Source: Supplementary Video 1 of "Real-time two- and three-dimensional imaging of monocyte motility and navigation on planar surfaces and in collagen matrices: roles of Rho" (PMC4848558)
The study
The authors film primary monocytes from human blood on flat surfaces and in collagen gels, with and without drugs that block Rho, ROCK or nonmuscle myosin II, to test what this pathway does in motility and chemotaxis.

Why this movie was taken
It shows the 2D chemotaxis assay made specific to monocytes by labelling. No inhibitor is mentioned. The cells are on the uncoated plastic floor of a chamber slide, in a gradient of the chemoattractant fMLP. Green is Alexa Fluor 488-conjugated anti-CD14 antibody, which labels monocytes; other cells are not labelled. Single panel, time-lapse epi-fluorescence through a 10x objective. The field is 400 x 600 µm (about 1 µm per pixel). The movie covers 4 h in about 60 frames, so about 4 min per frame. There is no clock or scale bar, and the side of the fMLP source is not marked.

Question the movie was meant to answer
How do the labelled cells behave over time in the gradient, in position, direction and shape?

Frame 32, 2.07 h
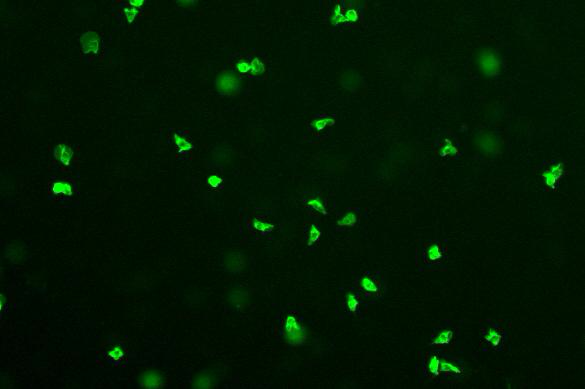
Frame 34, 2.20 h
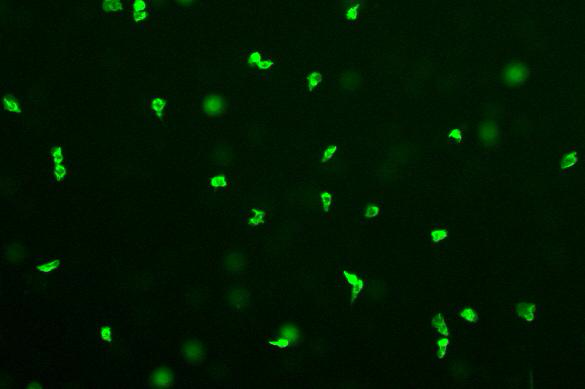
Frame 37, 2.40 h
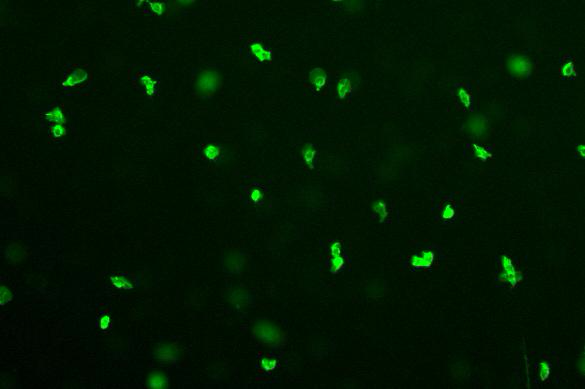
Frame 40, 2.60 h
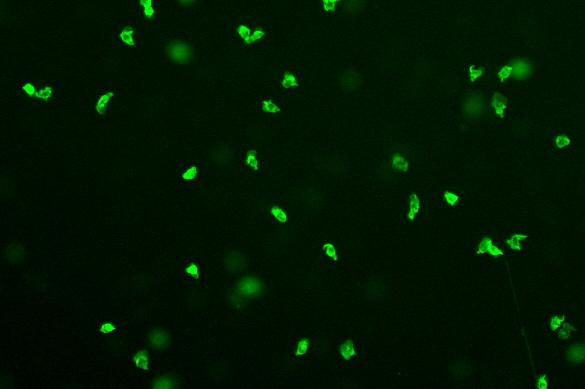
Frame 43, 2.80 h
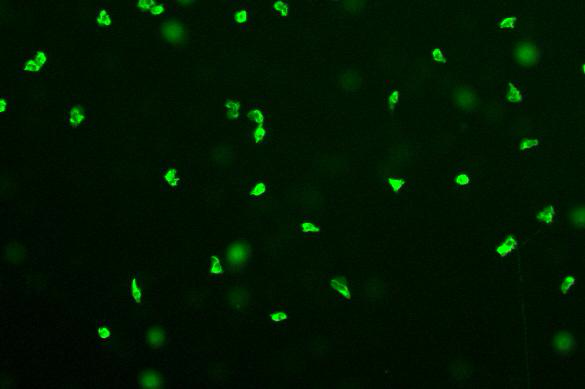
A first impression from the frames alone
A straight label-bearing strand enters with no cell at its tip, then spans well over 100 µm between monocytes. Seen: a thin straight line lengthens into the field from the rear edge. At 2.40 h it has no visible cell at its tip. By 2.47 h it reaches a cell pair, at 2.80 h it shows a second arm, and at 3.07 h it runs straight for roughly 160 µm from the cluster to a re-entering rear monocyte. It swings with the cells while stationary faint discs do not move, so it is not a scratch or stage artefact. Known: human monocytes can form membrane nanotubes suspended above the substrate (cited in the notes). Inference: a very long CD14-bearing tether under tension, or a label-binding fibre or DNA strand snagged by cells. The background explains neither.

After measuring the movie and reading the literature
Monocytes joined by a long stretching thread
In one event in one movie, crawling human monocytes stay joined by a single thin labelled thread whose span grows to about 190 µm and then shrinks as the trailing cell catches up; a stretched membrane tether is the likeliest cause, but the material was not tested.

What the strand is made of cannot be tested here: there is no membrane, actin or DNA stain and no isotype control, and it is one strand in one movie.

What is seen is clear enough. Human monocytes crawling toward fMLP on plastic usually look like separate cells, yet here one thin labelled line joins several of them for well over an hour. It stands out from parallel background lines (frame 38: 8.1 grey levels, null SD 0.44), and it rotates and moves with the cells while stationary objects stay put. It lasts until about frame 56-57, beyond the reported window.

One reported feature does not hold as written. The strand seems to enter with no cell at its tip, but in frames 33-37 the tip ends near codec block edges, and the extended line meets a leading monocyte within 2-8 px. That cell had crossed the same edge just before. The intervening stretch is barely above noise, so attachment is inferred.

The telling behaviour comes afterwards. The span went from 107 µm (frame 41) to 187 µm (frame 48) to 96 µm (frame 54), and closed as the trailing cell joined the leading cluster. Where measurable it stayed within a pixel rms of straight through frame 52, though not in frame 53. Most of the change lay on the trailing cell's side. A side arm appeared between two cells that had just touched. A membrane tether explains this best, at about 72%.

One measurement speaks for the main rival, a DNA or protein fibre climbed by the cell. In three of five shortening frames a faint line also extends behind the trailing cell. It fades within about 30 px of the cell centre, far less than the roughly 90 µm a fixed fibre should leave, and may be the cell's own tail; compression could hide a dim end. Steering of the cell by the strand is not shown.

The paper mentions only occasional elongated trailing ends of single cells, and Figs 2, 3 and 5 show no such strand. Four other movies show none, but are not fair repeats.

Nanotubes between stimulated human monocytes are known (PMC7933571), as are tubes over 100 µm stretched by separating cells (PMC9030013). What remains new is a single strand followed through lengthening and shortening during monocyte chemotaxis.

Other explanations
1. Label-binding DNA or protein fibre that cells snag and climb (about 20%). For: mixed mononuclear prep, no DNA stain, and the faint far-side line in 3 of 5 shortening frames. Against: that line is short and variable in direction (168, -124, -148 degrees), and no clear free end is seen in f46-51 or of the length expected. A very elastic or swallowed fibre is not excluded.
2. Single-cell elongated tail merely touching another cell (about 6%). For: the paper reports occasional elongated trailing ends. Against: length, two-cell ends, side arm.
3. Scratch, stage, camera or codec artefact for the whole line (under 2%). Against: it rotates from about +16 to -33 degrees and moves with the cells while stationary discs do not. The codec probably does clip the tip and deepen the gap.

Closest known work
Nearest by cell: PMC7933571 (opened): primary human monocytes form abundant suspended, branching nanotubes after LPS, zymosan or a TLR8 agonist. Same: cell type, thin tubes between cells. Differs: stimulus, hourly imaging; no chemotaxis and no single tube followed, in the passages read.
Nearest by mechanism: PMC9030013 (opened): nanotubes form when touching mesothelioma cells separate, stretch with migration, break and recoil; some exceed 100 µm. Differs: cancer cells on nanofibres.
PMC12247315 (opened): TNT-like tubes 10 to over 300 µm in infected porcine macrophages. Differs: infection, static measurement.
PMC3736131 (opened): human neutrophil cytonemes up to 100 µm that retract and reel in bacteria. Differs: cell type, not cell-cell.
PMC5357912 (not opened; abstract): nanotube length grows with migration distance in vaccinia infection.
PMC6222982 (not opened; abstract): nanotubes up to 150 µm.
Left as new: one strand followed through lengthening and shortening during fMLP chemotaxis of monocytes without inhibitor.

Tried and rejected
Whole line as a codec artefact: rejected; it rotates and moves with the cells, though the codec grid matches its clipped tip. Free entry without a cell: not the simplest reading, since extrapolated lines meet the leading cell, but the unseen stretch gave only 0.2-2 SD, so this is not proof. Further strands: none convincing in this movie or in 21 sampled frames of S6. Free end beyond the trailing cell: my first test (f46-48) found none; the wider test found a short faint one in f52, 54 and 56, and I lowered the tether probability from 80% to 72%. Gondola transport: the bright bump in f39-42 coincides with the top of the brighter segment, so not shown. Guidance of the trailing cell: not supported before f51.

